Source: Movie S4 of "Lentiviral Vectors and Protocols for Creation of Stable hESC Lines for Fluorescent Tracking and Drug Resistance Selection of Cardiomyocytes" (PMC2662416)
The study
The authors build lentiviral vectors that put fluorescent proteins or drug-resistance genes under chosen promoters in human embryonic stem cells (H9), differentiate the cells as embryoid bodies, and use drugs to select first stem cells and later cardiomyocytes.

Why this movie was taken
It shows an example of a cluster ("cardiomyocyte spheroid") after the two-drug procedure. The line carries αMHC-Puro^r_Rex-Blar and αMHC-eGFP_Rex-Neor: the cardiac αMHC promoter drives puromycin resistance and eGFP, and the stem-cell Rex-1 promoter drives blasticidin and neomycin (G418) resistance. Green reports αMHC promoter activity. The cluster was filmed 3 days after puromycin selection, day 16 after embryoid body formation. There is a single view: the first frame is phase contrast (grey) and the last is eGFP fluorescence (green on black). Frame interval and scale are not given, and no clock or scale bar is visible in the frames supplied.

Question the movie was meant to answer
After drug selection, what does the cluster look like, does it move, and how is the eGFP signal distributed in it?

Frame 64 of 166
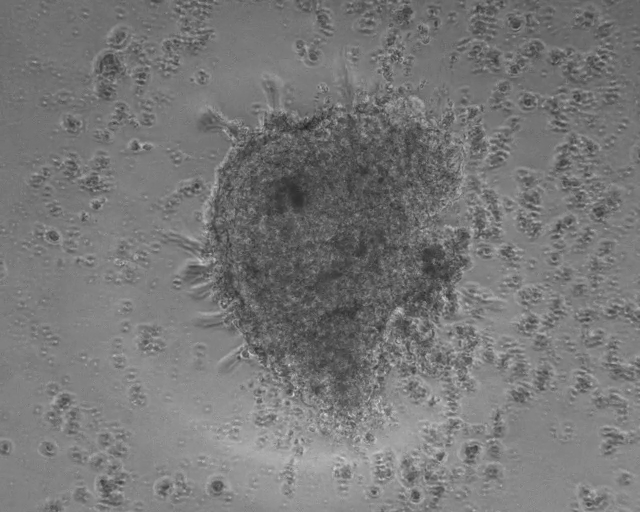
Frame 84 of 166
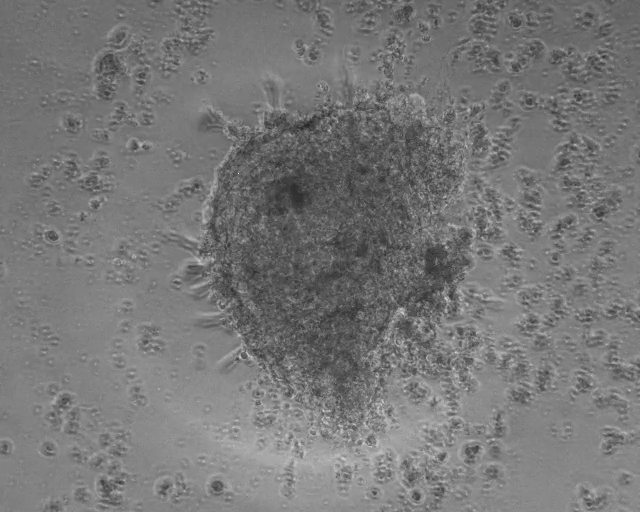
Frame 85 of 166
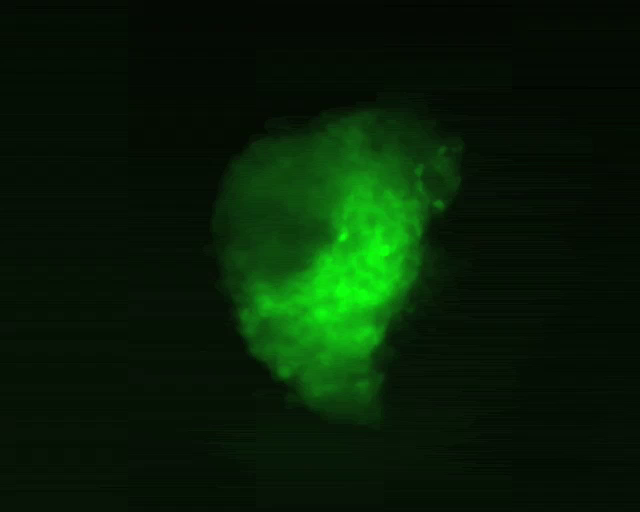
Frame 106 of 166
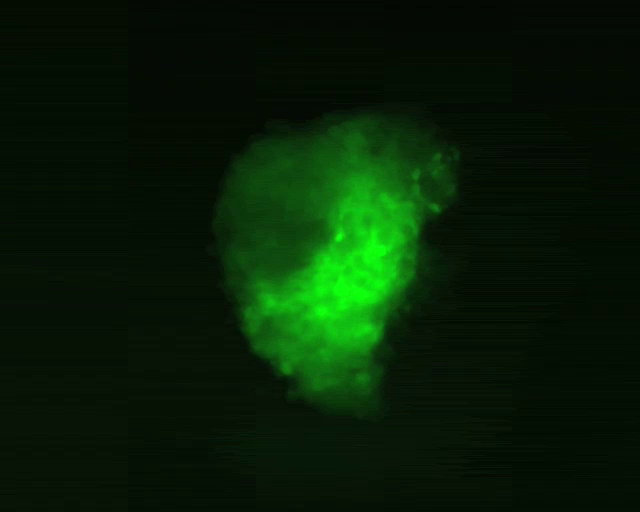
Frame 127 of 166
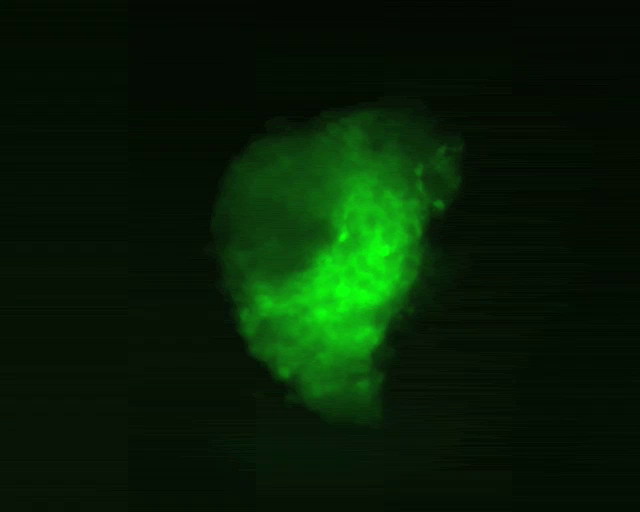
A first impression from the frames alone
Reporter-dim tissue shortens about as much as the eGFP-bright band. Frames: on contraction the very bright cell on the band's inner edge shifts toward the dim half (compare 100 with 104 to 106) and returns by 114. The rounded margin does not move away to make room, so the dim tissue between them becomes shorter. In the phase clip the same area also lost several percent of its area (earlier notes). Established: passive tissue in series with active muscle is usually stretched or carried along. Inference: many dim cells may be contracting cardiomyocytes that kept puromycin resistance but silenced or poorly express the separate eGFP vector. If so, eGFP would undercount cardiomyocytes in this two-vector line. Squeezing by bright tissue above or below the imaged plane remains a real alternative.

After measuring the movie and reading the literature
Reporter-dim heart tissue also shortens with the beat
In one drug-selected cluster of human heart cells, during the one beat filmed in phase contrast, the half that glows weakly with the heart-gene reporter also shrank by about 4% in area, so glow may miss some contracting tissue, although passive squeezing of soft tissue is not excluded.

What is missing comes first: no staining, calcium signal or dissection exists for this cluster, and everything below rests on one cluster and one phase-contrast beat, since each clip appears to be one beat played twice.

The cluster survived puromycin, so its cells should have used a cardiac promoter, yet a rounded half carries only about one-third of the band's eGFP signal. The first reader proposed that this dim half shortens about as much as the bright band. In phase contrast it does shorten: area falls 4.0% against 6.2% in the band, while the steepest linear shortening is about equal, 3.8 and 4.0%. Patch matching shows the outer margin and band edge approaching each other. A rest comparison reads zero and a rigid synthetic dim half about 1%. Fluorescence supports the landmark shifts but not strain values, because its flow fails the rigid control.

Does the tissue contract, or is it squeezed? The visible band alone is a poor explanation: in a flat elastic model it shrinks passive dim tissue by 1% or less. Measured shrinkage at 20-45 pixels from the margin is about 5%, where the rigid control reads almost nothing. The dim half also starts with the band.

Several results cut the other way. If passive tissue is five to twenty times softer and surrounding tissue or a thin rim contracts, the model approaches the measured averages. No model, passive or fully active, reproduces the depth profile. An affine fit to the outer strip even gave expansion. In Movie S3, dim tissue within 15 pixels of contracting bright tissue shrinks 1.1%, and farther away it does not shrink. Layers above or below remain untested.

The paper makes the ordinary reading plausible: selected clusters are 96% troponin-I positive, eGFP and resistance sit on separate vectors, and the drug-selected lines are non-clonal. It also acknowledges variable cardiac eGFP, but calls this spheroid "uniformly labeled", which the frames contradict. The nearest precedent opened is silencing of a separate transgene in puromycin-purified mouse cardiomyocytes (PMC4167328).

Verdict: seen, a real but uneven shortening of reporter-dim tissue in one cluster. Inferred, that some of that tissue contracts. Untested, why it is dim. The finding is a modest new case of reporter mosaicism, and "as much as the band" should be narrowed to one direction of strain.

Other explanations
1. Soft passive interior squeezed by a contracting rim or surrounding shell (about 0.25). For: models in a check with 5-20x softer passive tissue come close in mean strain. Against: with equal stiffness, a passive dim mask gives only -0.6 to -0.7%; the measured outermost 10 px shrink least (-1.2%, though edge-affected) while active-rim models give -2.6 to -6.3% there. A rim lying within the dim half would itself be weakly labelled contractile tissue. 

2. Bright tissue above or below the dim zone, or projected phase texture (about 0.15, overlapping with 1). For: phase projects the full thickness. Against: a thick eGFP-bright layer should glow in widefield, yet the zone is at one-third of band level. A 2-D movie and model cannot test it. 

3. Squeezing by the visible crescent alone (about 0.07). For: the band is concave toward the dim half and shortens mainly along its length; S3 shows a small shrinkage (-1.1%) next to bright tissue. Against: the model gives at most about -0.6% for the whole dim half and -1.0% inside. 

4. Tracking artefact in phase (about 0.03). Against: null, rigid control and patch matching. It is a real fault for fluorescence strain and near mask edges. 

5. Dimness from optical depth or absorption rather than weak expression: untested.

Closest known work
Nearest: PMC4167328 (passages opened). In puromycin-purified mouse iPS cardiomyocytes a separately integrated luciferase transgene is silenced during differentiation, less so at ROSA26. Same: a second transgene failing in drug-selected cardiomyocytes. Differs: species, reporter, promoter, no strain mapping in what I read. 
PMC2662416 (source, passages opened): same cluster; high purity and general reporter variation reported, this spheroid called uniform. 
PMC1896009 (passages opened): mouse alphaMHC-Puro-IRES-EGFP on one transcript, about 91% pure; the linked markers differ from the two-vector design. 
PMC4482509 (passages opened): separate MHC-EGFP and MHC-neo cassettes in mouse cells, EGFP used to count cardiomyocytes. 
Refs 11 and 13 of the source (variable cardiac eGFP) were not opened. Left as new: a regional, motion-based example in one cluster described as uniform.

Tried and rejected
Two beats per clip as replicates: rejected, frames look looped. Fluorescence flow as a strain measure in the dim half: rejected, fails the rigid control. Affine fit on the curved outer strip: gave expansion (+1.4%); I checked with local divergence, which gave shrinkage at 10-45 px. S3 as a clean negative control: weakened, since dim tissue within 15 px shrinks 1.1%. Visible band alone: disfavoured by the model. Passive interior with active rim: tested with depth profiles, not excluded. All-active model: overshoots. eGFP brightening on contraction (dim +4.4%, band +2.5%): fits compaction, cannot separate active from passive; some band pixels are saturated. A check gave no output and was rerun as a check.

